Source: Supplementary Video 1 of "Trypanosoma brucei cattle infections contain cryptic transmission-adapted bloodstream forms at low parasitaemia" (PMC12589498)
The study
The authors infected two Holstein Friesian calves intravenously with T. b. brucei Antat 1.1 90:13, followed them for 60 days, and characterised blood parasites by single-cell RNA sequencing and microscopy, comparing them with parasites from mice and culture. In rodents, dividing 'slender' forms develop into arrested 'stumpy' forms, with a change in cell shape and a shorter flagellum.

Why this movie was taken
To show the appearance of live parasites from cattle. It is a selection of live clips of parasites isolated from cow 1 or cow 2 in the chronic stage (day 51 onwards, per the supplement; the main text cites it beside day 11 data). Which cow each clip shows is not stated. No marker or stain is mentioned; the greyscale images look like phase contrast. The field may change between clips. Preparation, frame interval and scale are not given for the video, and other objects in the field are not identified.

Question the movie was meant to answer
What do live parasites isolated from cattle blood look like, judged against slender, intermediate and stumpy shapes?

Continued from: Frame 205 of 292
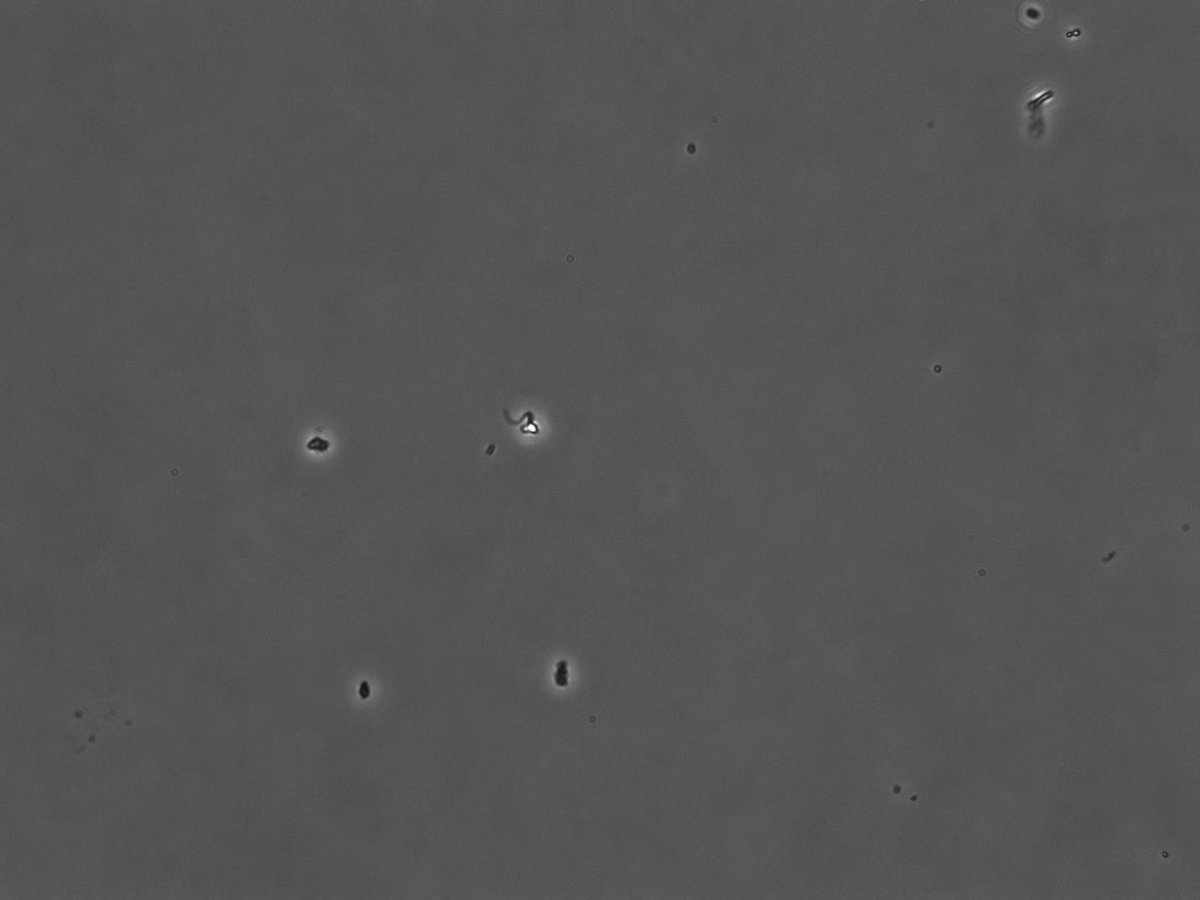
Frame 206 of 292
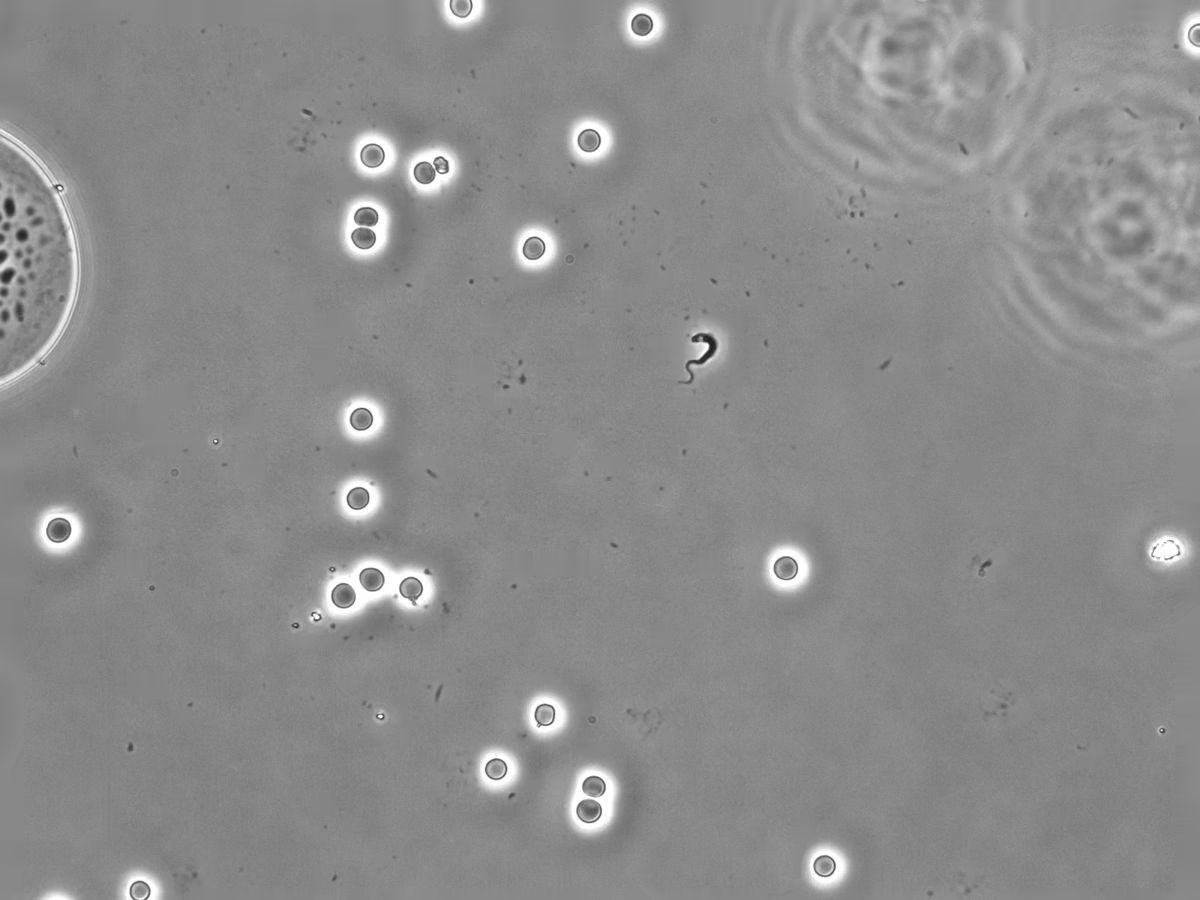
Another trypanosome appears in a new clip, possibly from the other cow, so nothing here continues the previous cell's refolding. This parasite is strongly polarised: a stout, dark, probably posterior half curves into an arch, then narrows abruptly into a thin, wavy stretch, probably narrow anterior and free flagellum bent by the beat. Its length along the curves is a little over four diameters of the neighbouring round cells, which are probably erythrocytes, and the thin stretch makes up about half of it. The thick rear makes intermediate more plausible than in most earlier clips, while the long thin end still argues against typical stumpy; tilt could thicken the arch.

A small pale spot lies near the blunt end. It could be a vacuole, perhaps an enlarged flagellar pocket, or an optical effect; persistence through beating would favour a real structure.

The many erythrocytes suggest that blood cells were removed less completely here. The large rounded body is probably an air bubble or droplet, and the tiny rods could be debris or bacteria.

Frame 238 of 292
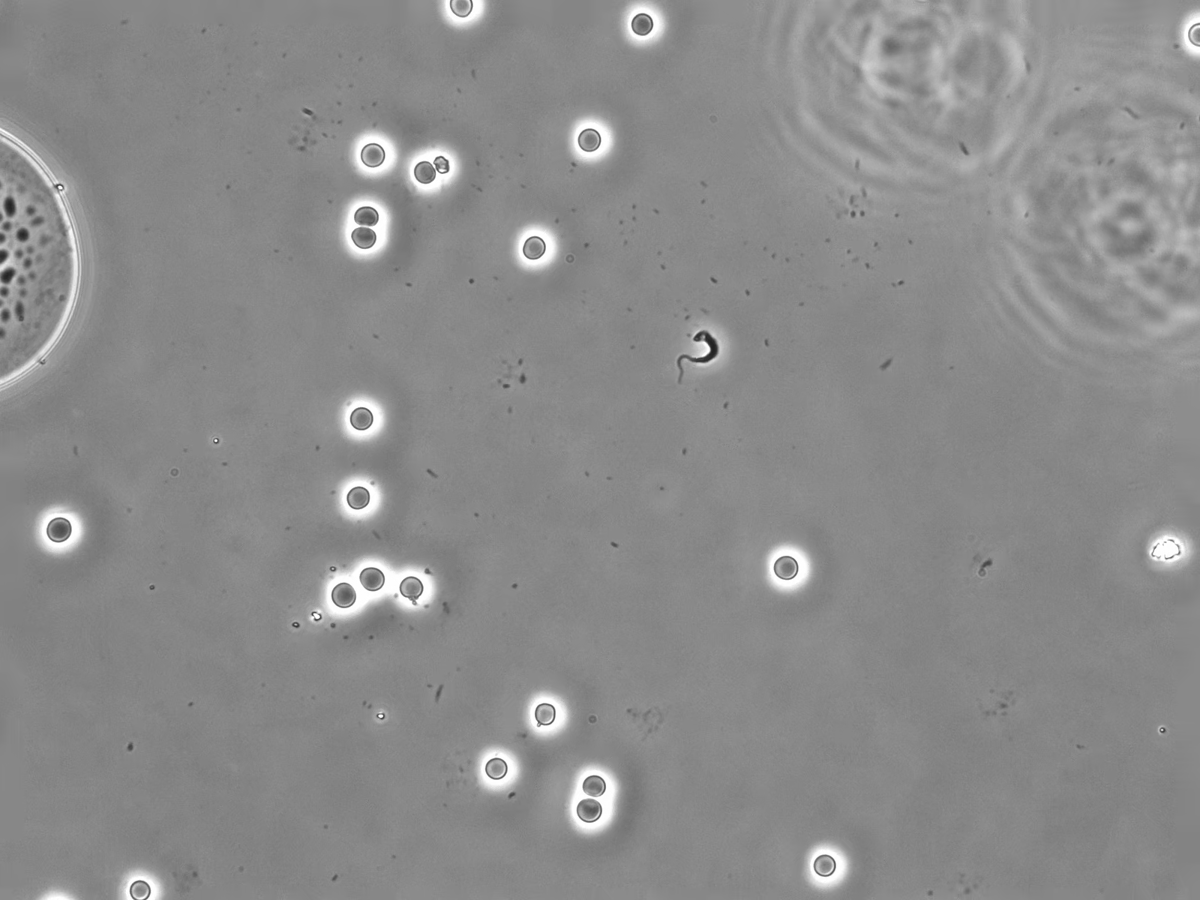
This parasite is alive, and its flagellum sends bends from the tip toward the body. Each bend forms at the thin, probably anterior tip, moves along the narrow half over about a dozen frames and fades where the body thickens; the next follows about 18 frames behind the first. In other work, tip-to-base waves drive forward swimming and are damped by the cell body (PMC3499580). Successive postures change gradually here, unlike in several earlier clips, so the direction is probably real: this cell beats more slowly or was filmed at shorter intervals.

The cell nevertheless makes no headway, and its stout, probably posterior half keeps its arch with only slight opening and tightening. The rear is probably lightly stuck to the glass along much of its length, so flagellar force bends only the free part; a stiffer, thicker body could add to this.

The pale spot near the blunt end persists, which modestly favours a vacuole or enlarged flagellar pocket, but the rear hardly moves and a fixed tilt would look equally constant. The stoutness persists too, keeping intermediate plausible, while the long, mobile thin end still argues against typical stumpy. The tiny rods hold their places, giving no sign of swimming bacteria.

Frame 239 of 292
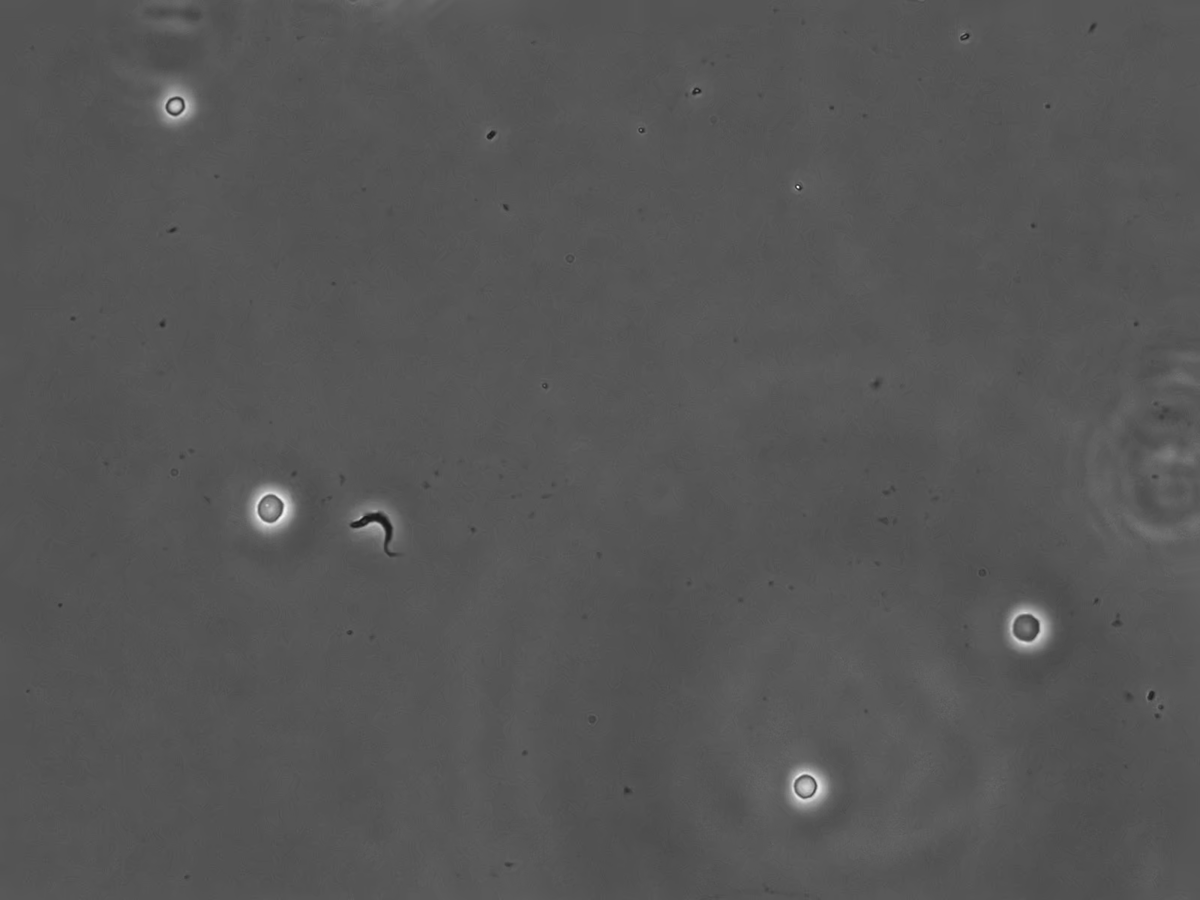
Another trypanosome appears in a new clip, possibly from the other cow, so nothing here continues the previous cell's anchored beating. This parasite carries most of its bulk in a dark, stout, probably posterior half, which arches and then tapers into a thin end whose tip hooks sharply, probably narrow anterior and free flagellum bent by the beat. Its curved length is a little over three diameters of the round cell beside it, probably an erythrocyte. The thin stretch looks shorter than in most earlier parasites, so intermediate is plausible and stumpy is harder to exclude. However, tilt could shorten it, and slender remains possible until the cell opens.

A small pale spot lies near the blunt end, much as in the previous parasite. That recurrence fits a structure such as a vacuole or enlarged flagellar pocket, but a twist in the thick body could look the same. The few remaining blood cells suggest more complete removal or greater dilution than in the previous clip.

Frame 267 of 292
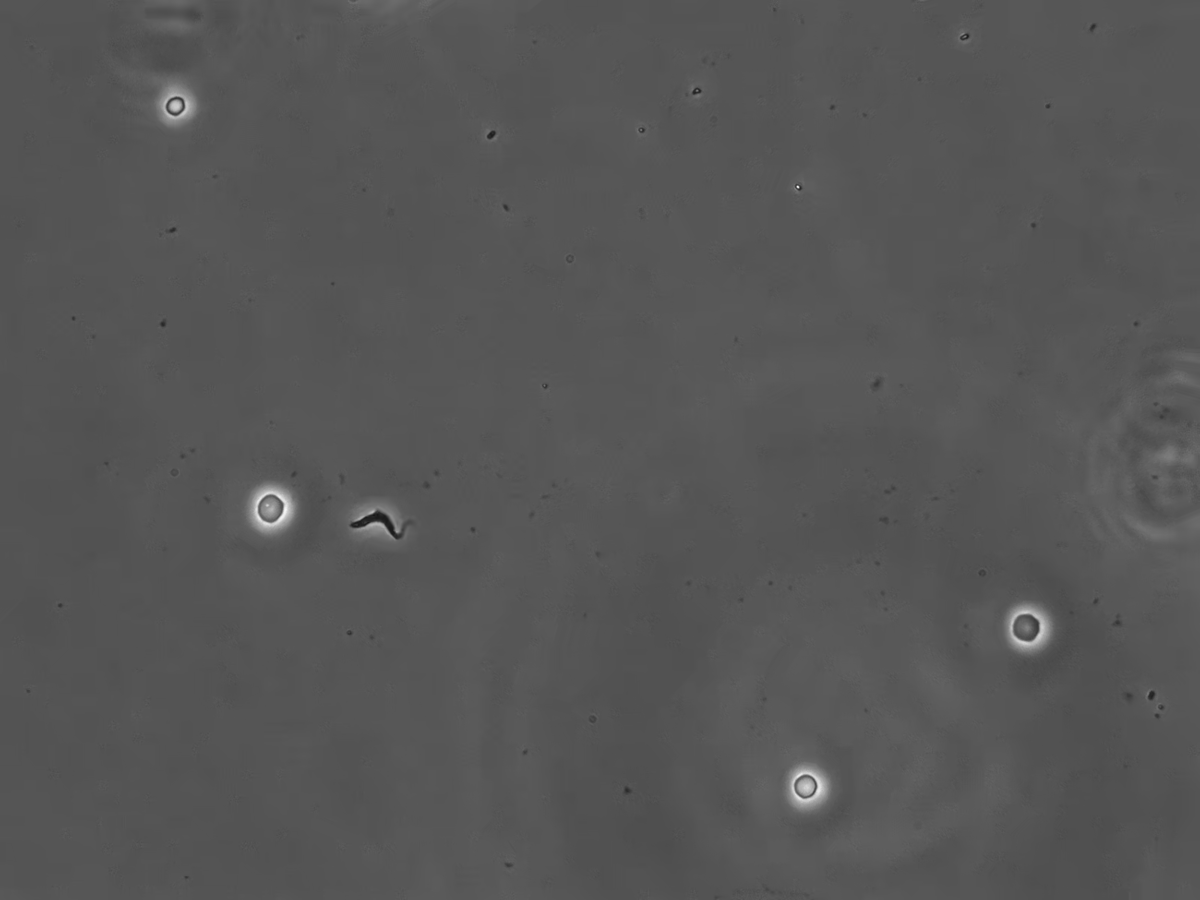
This parasite is alive, and its flagellum drives bending that swings the thin, probably anterior end while the blunt rear tip keeps its place. The anterior first curls below the body. It then flicks up in one frame and down in the next, almost without a break, as the arch flattens into shallow S-bends and reforms. The frames therefore catch only about two phases of each cycle, so beat frequency and wave direction cannot be read. The stout half flexes too, so any attachment to the glass is probably confined to the rear tip, unlike the previous parasite, whose whole rear half stayed arched. With the rear held, the beat yields bending without travel.

Two pale features behave differently. A small spot next to the rear tip stays throughout, which fits a vacuole or enlarged flagellar pocket, although the tip barely turns. A larger gap ahead of it brightens and dims with flexing, and bright loops flash where the whip joins the body; tilt or twist explains these better.

The pale, thin whip, probably free flagellum and some narrow anterior, reaches a little more than the width of the neighbouring round cell when opened. The stout body persists through the beat, so intermediate fits best; slender and stumpy remain possible.

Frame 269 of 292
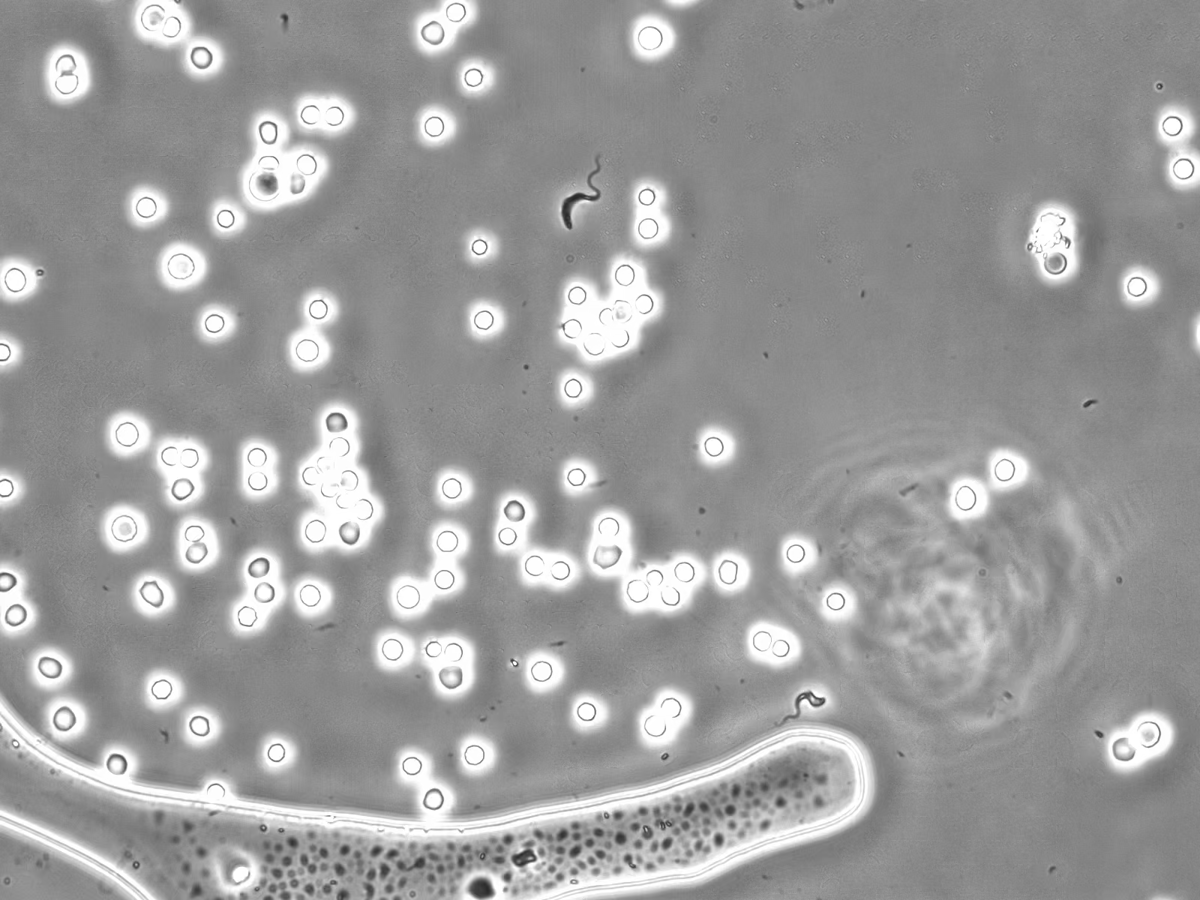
Two trypanosomes probably share the field in this new clip, so neither continues the previous cell's beating, and the source cow may differ. The one above the large blood-cell cluster is strongly polarised: a stout, dark, probably posterior half narrows abruptly into a long, thin, wavy stretch, probably narrow anterior and free flagellum carrying a bending wave. Its curved length is between five and six diameters of the surrounding round cells, probably erythrocytes, which vary in size. That long whip argues against typical stumpy, while the thick rear leaves intermediate plausible and slender possible.

The smaller one, beside the large finger-like structure, has a folded, dark end and a thin, wavy tail. It is probably bent or tilted, so its shorter outline does not show a shorter cell; beating would confirm that it is alive.

Many erythrocytes remain, some clumped. Settling, surface adhesion or antibody agglutination could each cause this. The granular finger-like structure is far too large to be a parasite, and is probably a trapped bubble or droplet.

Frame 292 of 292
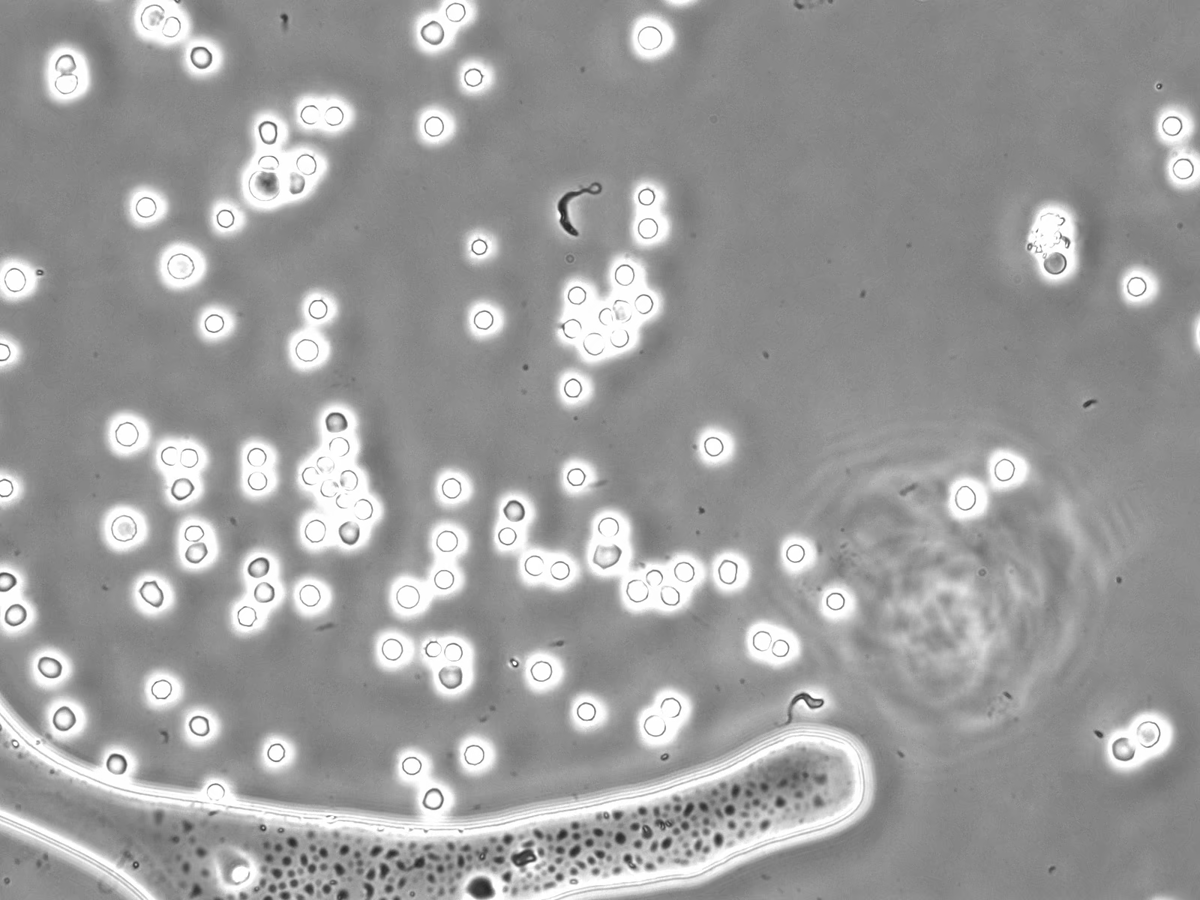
The upper trypanosome is alive and beating. Its flagellum swings the thin, probably anterior end from upright to the other side, draws it into successive S-bends, then brings it back with its tip curled into a small loop. The stout rear also flexes and pivots, but its tip stays within a fraction of a body length, so beating yields no travel; light attachment to the glass or inefficient tumbling would explain this.

The smaller parasite shows no beat. Its tail sags slowly in one direction, from wavy to hooked downward, while its folded end and tail tip stay put. It is probably stuck at both ends and sluggish, dying or dead, and shifting only passively. The erythrocytes and their clumps do not move, arguing against flow as the driver of the upper cell.

A small pale spot persists near the upper cell's rear tip through much of the sequence, even as the rear pivots, which favours a vacuole or enlarged flagellar pocket over a fixed tilt.

The upper cell keeps both its stout rear and long whip, arguing against typical stumpy and leaving slender or intermediate. Across the clips, these cattle parasites mostly look slender to intermediate, with none convincingly stumpy, but shape cannot reveal cell-cycle arrest, and selected clips cannot give proportions.

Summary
Bloodstream trypanosomes swim by passing bends along one flagellum attached to the body, probably driven by axonemal dyneins. Frame times are not given, so I use frame numbers. Ten clips appear to show different parasites, and the main parasite in each one beats. The first two (1–34, 35–51) writhe mostly through the thin, probably anterior end without travelling. The third (52–78) travels about one and a half body lengths, mostly thin end first, perhaps with drift. The fourth (79–104) pivots about its thick rear. The fifth (105–142) shifts over one body length, partly thick end first, perhaps with drift. The sixth (143–166) kinks and reopens in place. The seventh (167–205) uncoils and tumbles, and changes posture greatly between 204 and 205. The eighth and ninth (206–238, 239–268) beat with the rear held. In the last clip (269–292) one parasite bends among still erythrocytes, while a smaller one only sags slowly and shows no beat. In 206–238 bends can be followed from flagellar tip toward the body, about 18 frames apart. In 239–268 the thin end alternates almost every frame, so that beat is undersampled; in the other clips wave direction stays unresolved. No cell visibly divides or changes stage.

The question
The movie answers partly. Live parasites from cattle blood look elongated, flexible and strongly polarised, with a thicker, probably posterior body and a thin anterior, probably ending in a free flagellum. They mostly look slender to intermediate. Frames 1–34 and 104 favour that range through a persistent taper and long anterior. Frames 143–166, 206–238 and 269–292 combine a stout rear with a long whip, making intermediate plausible. The cell at 239–268 has a shorter whip than those at 206–238 and 269–292 and is the hardest to separate from stumpy, but none is convincingly stumpy. Without a scale bar, nuclear or kinetoplast stain, stage marker or reference cells, shape cannot establish stage or arrest, and selected clips cannot give proportions.

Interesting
1. Several parasites pair a stout body with a long thin end (143–166, 206–238, 269–292), so body thickening may not be tightly coupled to flagellar shortening in cattle. Confidence is low to moderate, because tilt or preparation for division could thicken the body. Measure body width and flagellum length in the same cells, with PAD1 and DNA staining, against mouse parasites.

2. The rear tip often stays put while the front beats (35–51, 79–104, 143–166, 206–238, 239–268). In 206–238 the waves run tip to base, the direction that drives forward swimming in other work (PMC3499580), yet the cell does not advance. The pattern is clear, but its cause is not: probably light sticking to glass, possibly a surface property of these parasites. Compare non-stick chambers, viscous medium and whole blood at high, stated frame rate, alongside mouse parasites.

3. A small pale spot near the rear tip persists through beating in three parasites (206–238, 239–268, and most of 269–292, where the rear also pivots). It may be a vacuole or an enlarged flagellar pocket, perhaps reflecting stress from purification. Confidence is low to moderate. The larger bright spots at mid-body (35–51, 143–166, 167–205) come and go with folding and are probably optical. Label endocytic compartments and lipid, and image in three dimensions before and after purification.

